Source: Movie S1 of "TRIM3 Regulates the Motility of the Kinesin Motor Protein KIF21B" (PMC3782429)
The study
KIF21B is a neuronal motor protein that uses microtubules as tracks. The authors ask whether TRIM3 has a role in the stability or behaviour of KIF21B, using cultured hippocampal neurons from wild-type and Trim3 knockout mice.

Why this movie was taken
It is the live recording behind Figure 5A, the wild-type case. A cultured mouse hippocampal neuron (6-11 days in vitro) expresses KIF21B fused to the red fluorescent protein mCherry, shown here in greyscale; brighter means more mCherry-KIF21B. The paper describes the signal as being in neuronal dendrites. Cells were imaged about 16 h after transfection, at 37 °C, on a fluorescence microscope (spinning disk confocal or camera-based). Single panel, one channel, 118 frames, stated rate 1 image per second, so about 2 min if each frame is one image. No clock or scale bar is visible in the frames supplied, and the direction of the cell body is not marked.

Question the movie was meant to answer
How do mCherry-KIF21B particles behave over time along the processes of a wild-type neuron?

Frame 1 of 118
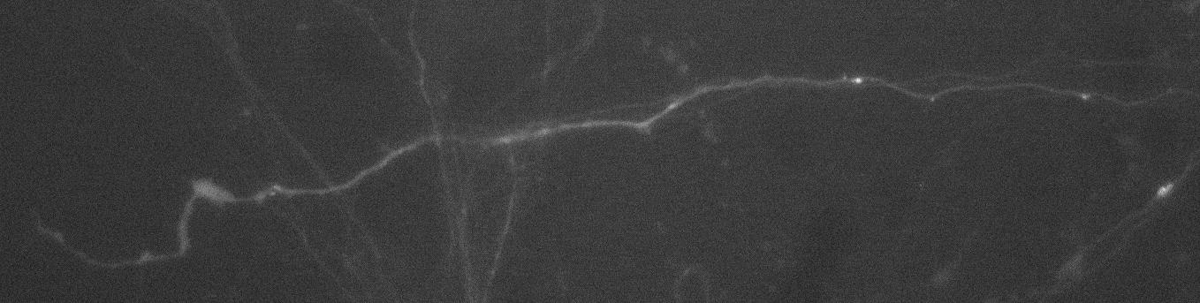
The neuron has filled a long process with mCherry-KIF21B, a kinesin-4 motor that burns ATP to step toward microtubule plus ends and can make growing ends pause (PMC5383399). In other work, dendrites carry microtubules of both orientations (PMC7063570), so a plus-end motor can move outward or back depending on its track, whereas axonal tracks point almost uniformly outward. KIF21B also carries a domain that inhibits its own motor without fully keeping it off microtubules (PMC5383399). TRIM3, a RING-type ubiquitin ligase, is present here; the study asks whether it affects KIF21B's stability or its motility, and this wild-type cell sets the baseline.

At this moment KIF21B exists in two forms. Continuous signal along the shaft probably reflects soluble or sparsely bound motor, stronger where the process is thick simply because it holds more cytoplasm. Against it stand compact puncta, brightest on the thin stretch of the main process, with another on a separate neurite nearby. A clear spot just beyond the sharp bend and a weaker concentration on the thick shaft are also present. These are probably clusters of motors, perhaps on cargo, though overexpression aggregates are possible. The broad swelling near the process's bent end is more likely a volume-rich varicosity or growth-cone-like region than one particle. Fainter crossing neurites contain little motor, and the branch in the close-up shows no distinct particle. Whether any punctum is moving cannot yet be known.

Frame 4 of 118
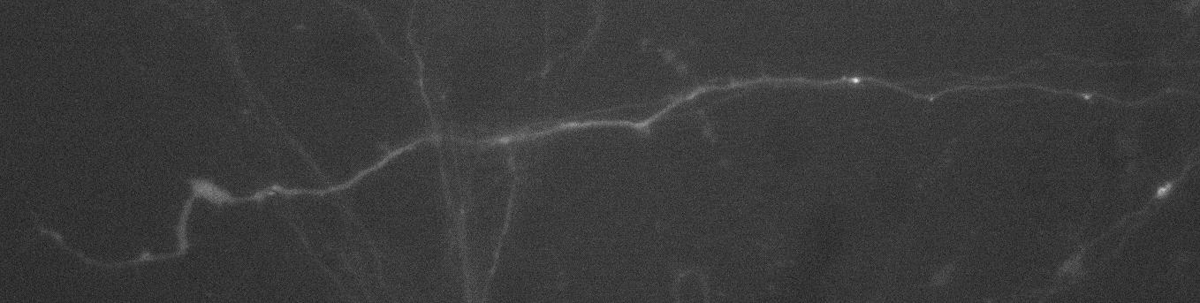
KIF21B is being carried along the process. A faint concentration on the thick shaft, near where a side neurite meets or crosses it, advances by similar steps in every frame toward the bend and the thinner stretch beyond. Three successive displacements in the same direction favour active transport over diffusion. Probably several motors, perhaps on a shared cargo, step processively along one microtubule bundle, although co-transport by another motor would look the same. The particle sharpens, then becomes elongated, which may reflect focus or motion during the exposure rather than motors joining or leaving. With the cell body unmarked, this cannot be called outward or inward transport.

A second particle, just beyond the bend, moves the same way over these frames, climbing the rising stretch at a similar pace. It starts at least as bright as the first and loses some contrast against the shaft signal as it goes, so two KIF21B carriers are travelling at once. The brightest puncta on the thin stretch and on the neighbouring neurite barely shift, so they are probably paused, anchored or aggregated.

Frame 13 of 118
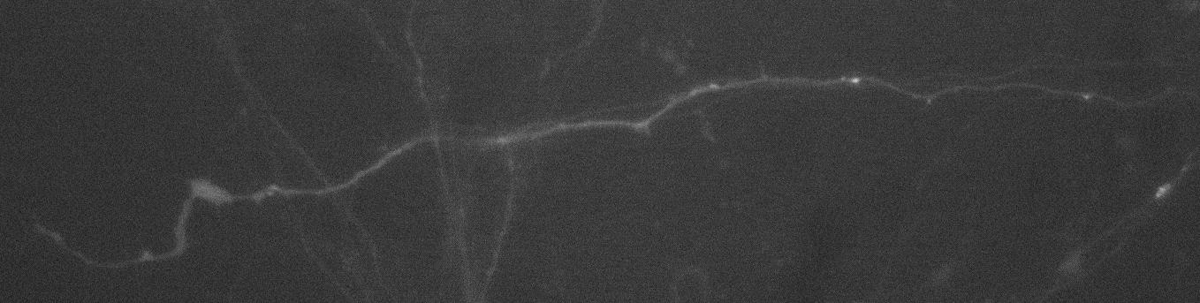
Two KIF21B particles now meet on the rising part of the process. The first is carried through the sharp bend without a visible stop, so motors are probably engaged with continuous or overlapping microtubules there; a handover between tracks is also possible. The second, ahead of it, keeps moving away for about a second, turns round where the slope levels off, and comes back toward the bend for about four seconds. Opposed movement within seconds on one short stretch fits oppositely oriented microtubules, or dynein pulling against the kinesin.

The two spots coincide for about two seconds and move forward together as one brighter spot, close to the sum of both. The brightening is therefore overlap, not motor recruitment. One spot then pulls ahead in the original direction while another stays behind near the turning point. The simplest reading is that the first particle passed the second, but they could have swapped roles or exchanged motors while they overlapped.

The short spur at the bend keeps a similar signal after the particle passes, so there is no sign of motor left there. The brightest puncta remain in place: mobile and immobile KIF21B coexist in this process.

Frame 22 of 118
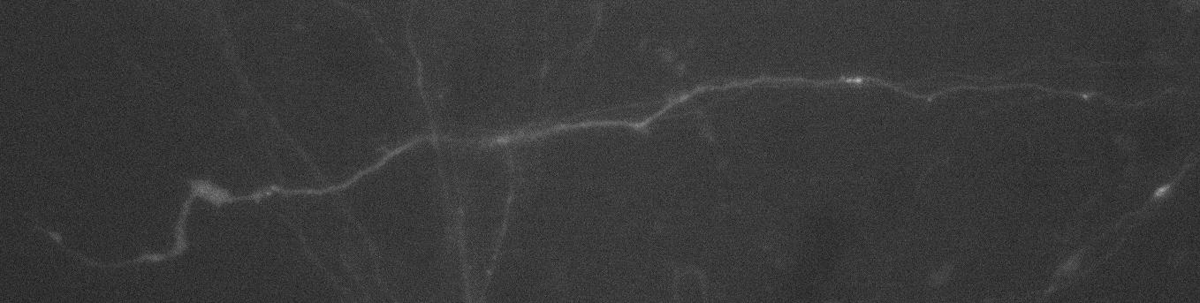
The neuron's transport machinery keeps one KIF21B particle moving in one direction along the thinner shaft until it reaches the bright, stationary punctum. It advances by fairly similar amounts per frame, with no reversal or resolved stop, so motors are probably engaged for most of the run. If it is the particle that started on the thick shaft, the whole run spans about 21 s. It passes the base of a small side protrusion and stays on the main shaft, probably because its track continues along the main bundle. The last advance is shorter as it closes on the punctum, where the two signals nearly join. This could be slowing at a crowded or anchored site, docking, or overlap while passing. A small, faint particle beside the punctum was already there, so it is not the arriving one.

The spot left behind after the meeting near the top of the rising stretch does not follow. It creeps slowly back toward the bend throughout the interval, much more slowly than the run ahead of it. Weakly stepping motors, drag from a tether or near-balanced opposing motors could each give such a creep.

On the segment between the swelling and the thick shaft, another faint particle begins to move away from the swelling in the last few seconds.

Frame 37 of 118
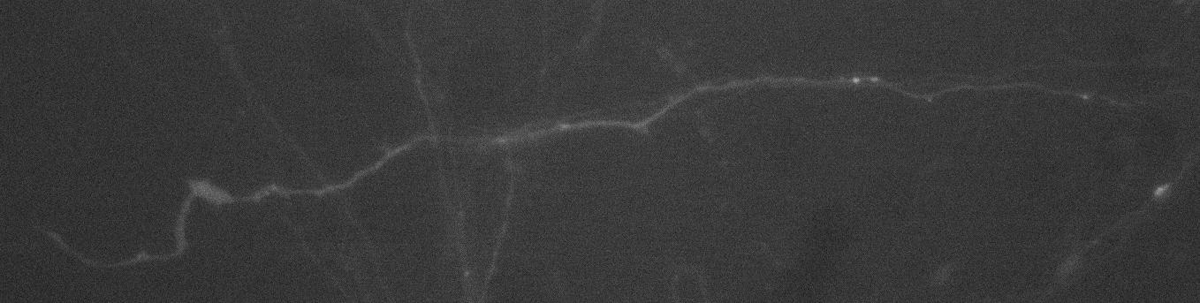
KIF21B is now being carried fast in the opposite direction along the same process. The spot that had been creeping back after the meeting on the rising stretch suddenly runs back through the bend onto the thick shaft. It covers this at a fairly steady pace in about 6 s, then stops abruptly and stays put for roughly 8 s. The switch from creep to run suggests release from a tether or engagement of more motors; the stop fits a roadblock, a microtubule end, an anchor or motor inhibition. Two-way traffic fits a plus-end motor on dendritic microtubules of mixed orientation, although dynein could instead be pulling KIF21B-bearing cargo along uniform tracks.

At the bright punctum, the arriving particle appears on the far side within about a second, draws in until the two make one compact spot for several seconds, then leaves onward about 13 s after arriving. That it had already reached the far side makes a stall just past the punctum the simplest reading, arguing against permanent docking. Overlap still hides identities, so released or exchanged material remains possible.

Beyond the second, fainter punctum, a dim particle moves off in the same onward direction.

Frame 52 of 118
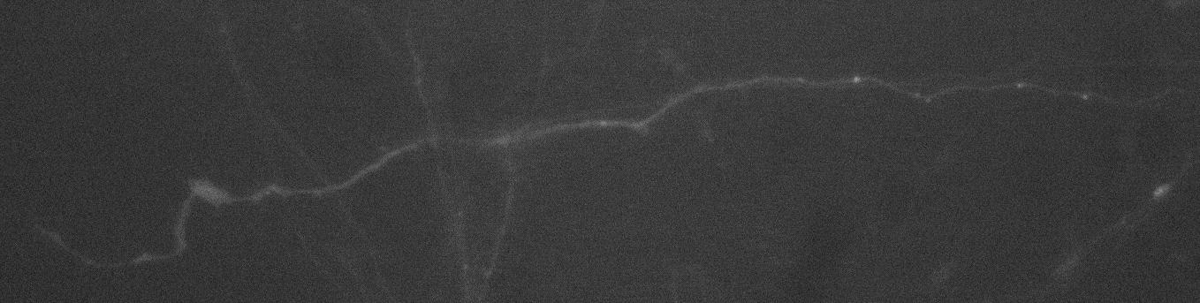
The neuron's transport machinery now carries KIF21B well beyond the bright punctum, through the next kink and along the thin stretch, in the same direction as the first run. The departing particle starts slowly, speeds up through the kink, slows for about two seconds, then moves on more slowly. Uneven pace without reversal fits obstacles, track changes or fluctuating numbers of engaged motors. As it clears the kink, a fainter spot appears just behind it, slides back for two to three seconds and then creeps forward again. The spot was not distinct there before, so some motor may have been shed, or a particle sitting at the kink set moving.

The small particle beside the bright punctum also leaves, running the opposite way for about 7 s before stopping; its old place is empty while the punctum stays. KIF21B therefore leaves this site in both directions within seconds, as expected if tracks of both orientations or opposed motors meet there.

On the thick shaft, the paused particle holds for several more seconds and then moves slowly back toward the bend, the way it came. Its old position dims as it leaves, so this is probably a true reversal. KIF21B may have switched to an oppositely oriented microtubule; published work is cited for track switching by KIF21B motor teams (PMC10106616). The balance with dynein could also have shifted.

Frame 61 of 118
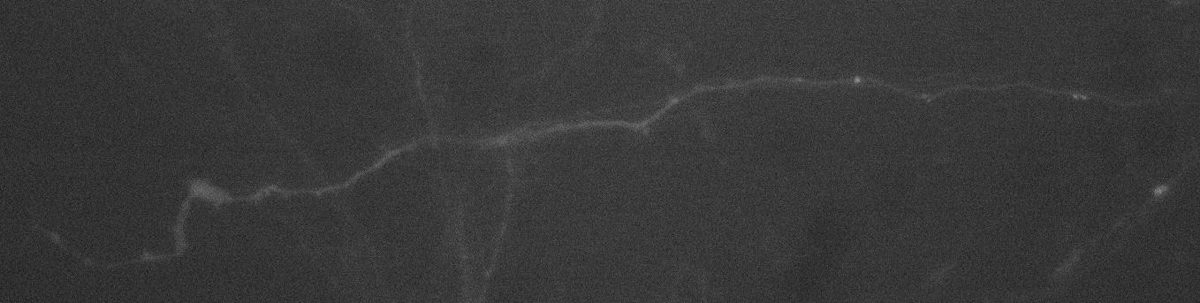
The neuron's transport machinery carries the reversed KIF21B particle back through the bend and onto the rising stretch. It barely moves for the first second, then advances steadily to the bend and seems to speed up beyond it. Several seconds of one-way travel, leaving no bright spot at the old pause site, strengthen the case for a true reversal over local jitter. This stretch therefore supports movement both ways, either on oppositely oriented microtubules or through a shifted balance with dynein. The gradual restart could reflect more motors engaging or the particle escaping an obstacle.

Farther along, the particle that left the bright punctum keeps its direction but slows progressively as it nears a second, stationary punctum. It ends almost beside it, the two still distinguishable, so docking is not established. Because slowing begins before they meet, direct collision alone is unlikely; fewer engaged motors or a sparser, crowded track could explain it. The original bright punctum stays in place.

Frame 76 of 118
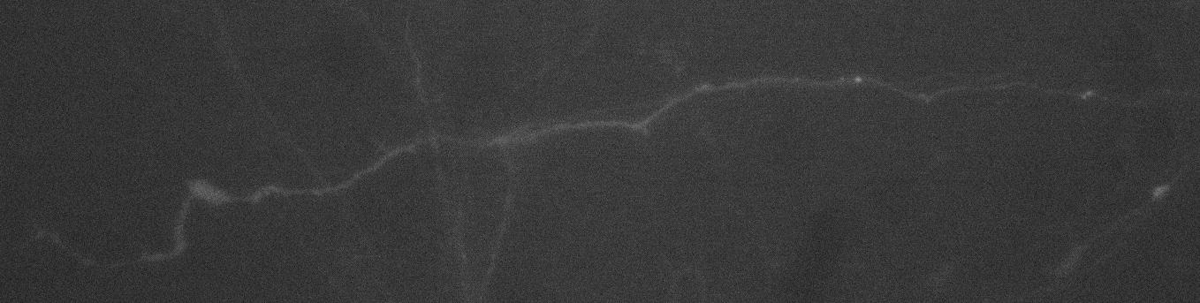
The reversed KIF21B particle now moves in a stop-and-go fashion. It almost halts partway up the rising stretch for several seconds, makes a quick advance over about two seconds, then nearly stops again where the slope levels off. Both stops lie close to places where KIF21B turned or lingered in the opening seconds, so they may mark lasting features such as microtubule ends or track junctions. KIF21B can itself pause at growing microtubule ends in other work (PMC5383399), but no microtubules are labelled here. Active stepping broken by pauses is likelier than diffusion.

The small particle that had left the first bright punctum, after standing still for about 13 s, returns to its old place beside it within about 7 s. It is thus a second KIF21B particle that reverses after a pause, and it comes back to the same site, which suggests a preferred holding place there.

Farther out, the particle that had been slowing joins the second stationary punctum within about two seconds, and the two remain one compact spot for roughly ten seconds. Their combined signal is roughly the sum of the two. By the end this spot is slightly elongated, with no resolved departure. The site may be a shared stalling point, but fusion, docking and simple overlap look alike. The original bright punctum remains in place, probably anchored or aggregated.

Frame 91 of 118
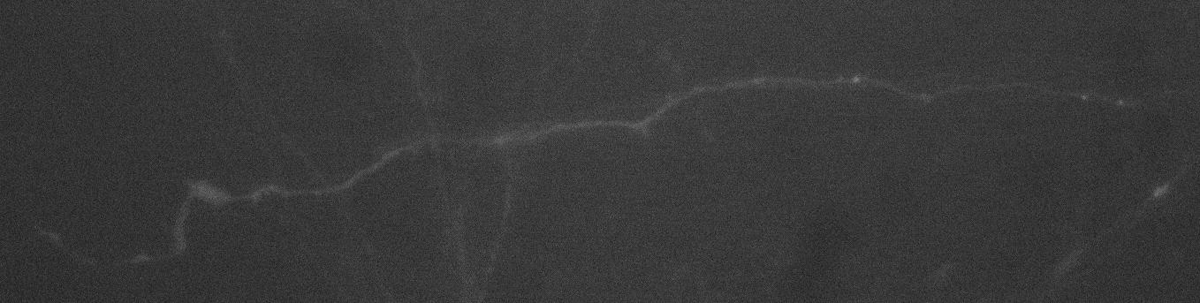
The neuron's transport machinery frees a KIF21B particle from the second stationary punctum, so the elongation at the end of the last interval was probably the start of separation. One spot stays in place while another draws away, on the far side, for about seven seconds, then stalls for roughly eight. Allowing for bleaching, each carries about the signal it had before they met, so no net transfer is evident, though an even exchange would be invisible. This repeats the merge-and-release at the first punctum and favours temporary stalling over permanent capture.

The reversed particle continues one way along the levelling stretch toward the first punctum, which stays put. It advances for about three seconds, slows almost to a stop for several, advances again, then slows to a near halt. Alternating runs and pauses fit motors detaching and rebinding, meeting obstacles or changing tracks. Because this particle also pauses away from any bright punctum, puncta are not required for stalling.

Between the swelling and the thick shaft, the faint particle that had stopped there about a minute earlier appears to move on, again away from the swelling, so even a long stop need not be final.

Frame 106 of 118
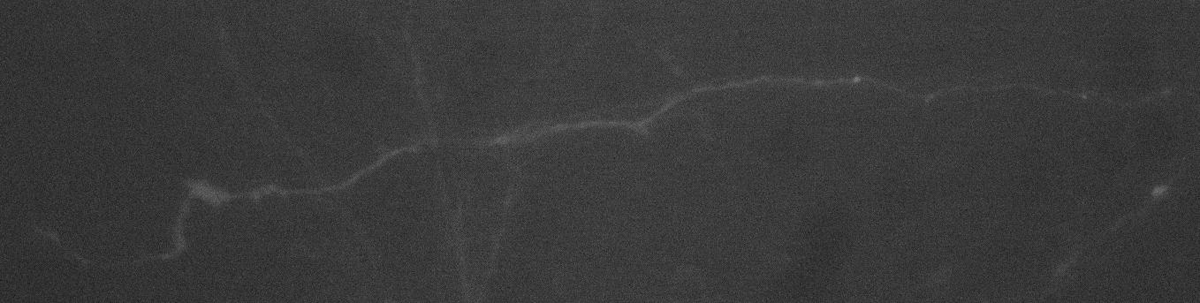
The neuron's transport machinery moves the reversed KIF21B particle closer to the first bright punctum in another stop-and-go cycle. It creeps for about five seconds, makes a quick advance over roughly four, then slows to a near halt short of the punctum and of the small particle beside it. It never clearly turns back, so the motors probably remain on, or return to, tracks of the same polarity; brief detachment, an obstacle or a changing number of engaged motors could each explain the pauses. Dynein could still be the motor pulling it.

Farther out, the particle released from the second punctum ends its stall and moves on for about five seconds, nearly stops for another few, then hops forward and creeps on. It becomes faint but can be followed through the interval in its original direction, so it has neither dispersed nor been captured. The second punctum keeps its place but looks weak, and with such dim signal that cannot be read as motor loss.

Beyond the swelling, on the thin terminal stretch, a diffuse concentration drifts toward the swelling for most of the second half of the interval. It may be a slower carrier, or a local change in process shape.

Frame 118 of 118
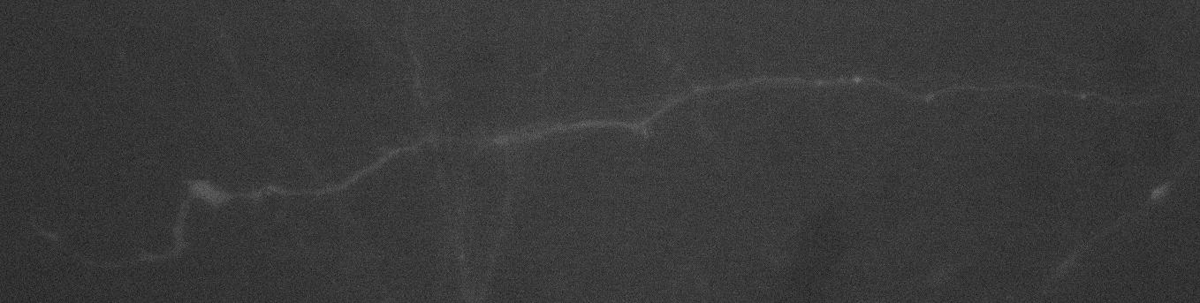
KIF21B ends the recording with one carrier stalled and others still moving. The reversed particle holds just short of the first bright punctum, and of the small particle still beside it, for essentially the whole interval, about 12 s, so it does not reach or merge with either. It probably stays tethered by weakly stepping or inhibited motors, or faces an obstacle; a diffusing particle should have wandered.

Farther out, the particle released from the second punctum speeds up again and leaves the field in its original direction within about five seconds. Its path joins the earlier one without a gap, so it is very probably the same carrier, and its slow spell was another pause. Beyond the broad swelling, another faint concentration moves away from the swelling for about four seconds, then stops. It had just been drifting toward the swelling, so this too is a change of direction. The swelling itself is unchanged apart from the general dimming, consistent with a volume-rich region.

Across the movie, wild-type KIF21B shows two-way runs, pauses, reversals by more than one particle, and temporary stalls beside stationary puncta. What TRIM3 contributes requires the knockout comparison.

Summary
KIF21B is a kinesin that steps toward microtubule plus ends, and in this neuron it appears as diffuse signal along the process, stationary puncta and several mobile particles. From about 0 to 21 s, one particle ran along the thick shaft, through the bend and up to the first bright punctum. On the way, at about 9-12 s, it met a second particle that had moved ahead and then turned back; one spot went on and one stayed. The onward spot stalled at the punctum for about 13 s, left on the far side, passed the next kink, stalled at a second punctum at about 62-75 s, and after further pauses left the field at about 110 s. The spot left behind crept back, ran the opposite way at about 22-28 s, paused for about 15 s, then reversed. It returned through the bend by about 60 s, advanced in runs and pauses, and stalled just short of the first punctum for the last 12 s. A small particle beside that punctum left it at about 42 s, stood still nearby for about 13 s and came back by about 69 s. Directed runs imply active transport, by KIF21B itself or by a partner such as dynein. Signal falls by about half along the process and on the neighbouring neurite together, probably by bleaching, so the dimming does not show KIF21B degradation.

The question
The movie answers the question clearly in kind, but only partly in numbers. In this wild-type neuron, mCherry-KIF21B particles move in both directions, with runs of several seconds, variable pace, pauses and reversals, while the brightest puncta stay put. Frames 1-22 show the sustained run and the meeting of two particles, 22-37 the opposite run and pause, 37-61 the reversal and return, 61-106 the stop-and-go movement, and 106-118 a long stall. A second particle leaves and regains its place beside the first punctum in frames 42-69. Merging and separation occur in frames 10-13, 22-36 and 61-77, where overlap hides particle identity. Fainter particles also move between the swelling and the thick shaft and beyond the second punctum. Speeds need a scale bar, outward or inward direction needs the cell body, and frequencies need more cells. TRIM3's effect cannot be judged without knockout cells.

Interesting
1. Particles merged with two stationary puncta, and a spot left each on the far side. The puncta could be temporary stalling or motor-exchange sites. At the second, signal before and after matches once bleaching is allowed for, so net transfer is not evident. I am fairly sure of the merging and separation, but unsure of particle identity. Photoconvertible KIF21B, converted only in the arriving particle, would separate pass-through from exchange.

2. At least two particles went back the way they came after pauses of 13-15 s, and one turned round within seconds near the start. They may have switched to oppositely oriented microtubules, as proposed for KIF21B teams (work cited in PMC10106616), or dynein may have taken over; opposed motors on one vesicle are enough for reversals in a purified system (PMC10662051). The reversals are well supported, their cause unknown. Imaging EB3 comets to map plus ends, with and without acute dynein inhibition, would help.

3. The reversed particle repeatedly paused away from bright puncta, on the rising stretch close to where KIF21B had turned or lingered a minute earlier. Since KIF21B can pause microtubule growth in other work (PMC5383399), some pauses may be at microtubule ends; lasting obstacles, track junctions or motor detachment are equally possible. I am confident of the pauses, less so that the sites are the same, and unsure of the mechanism. Two-channel imaging with labelled microtubules and EB3, plus motor-domain mutants, would test it.

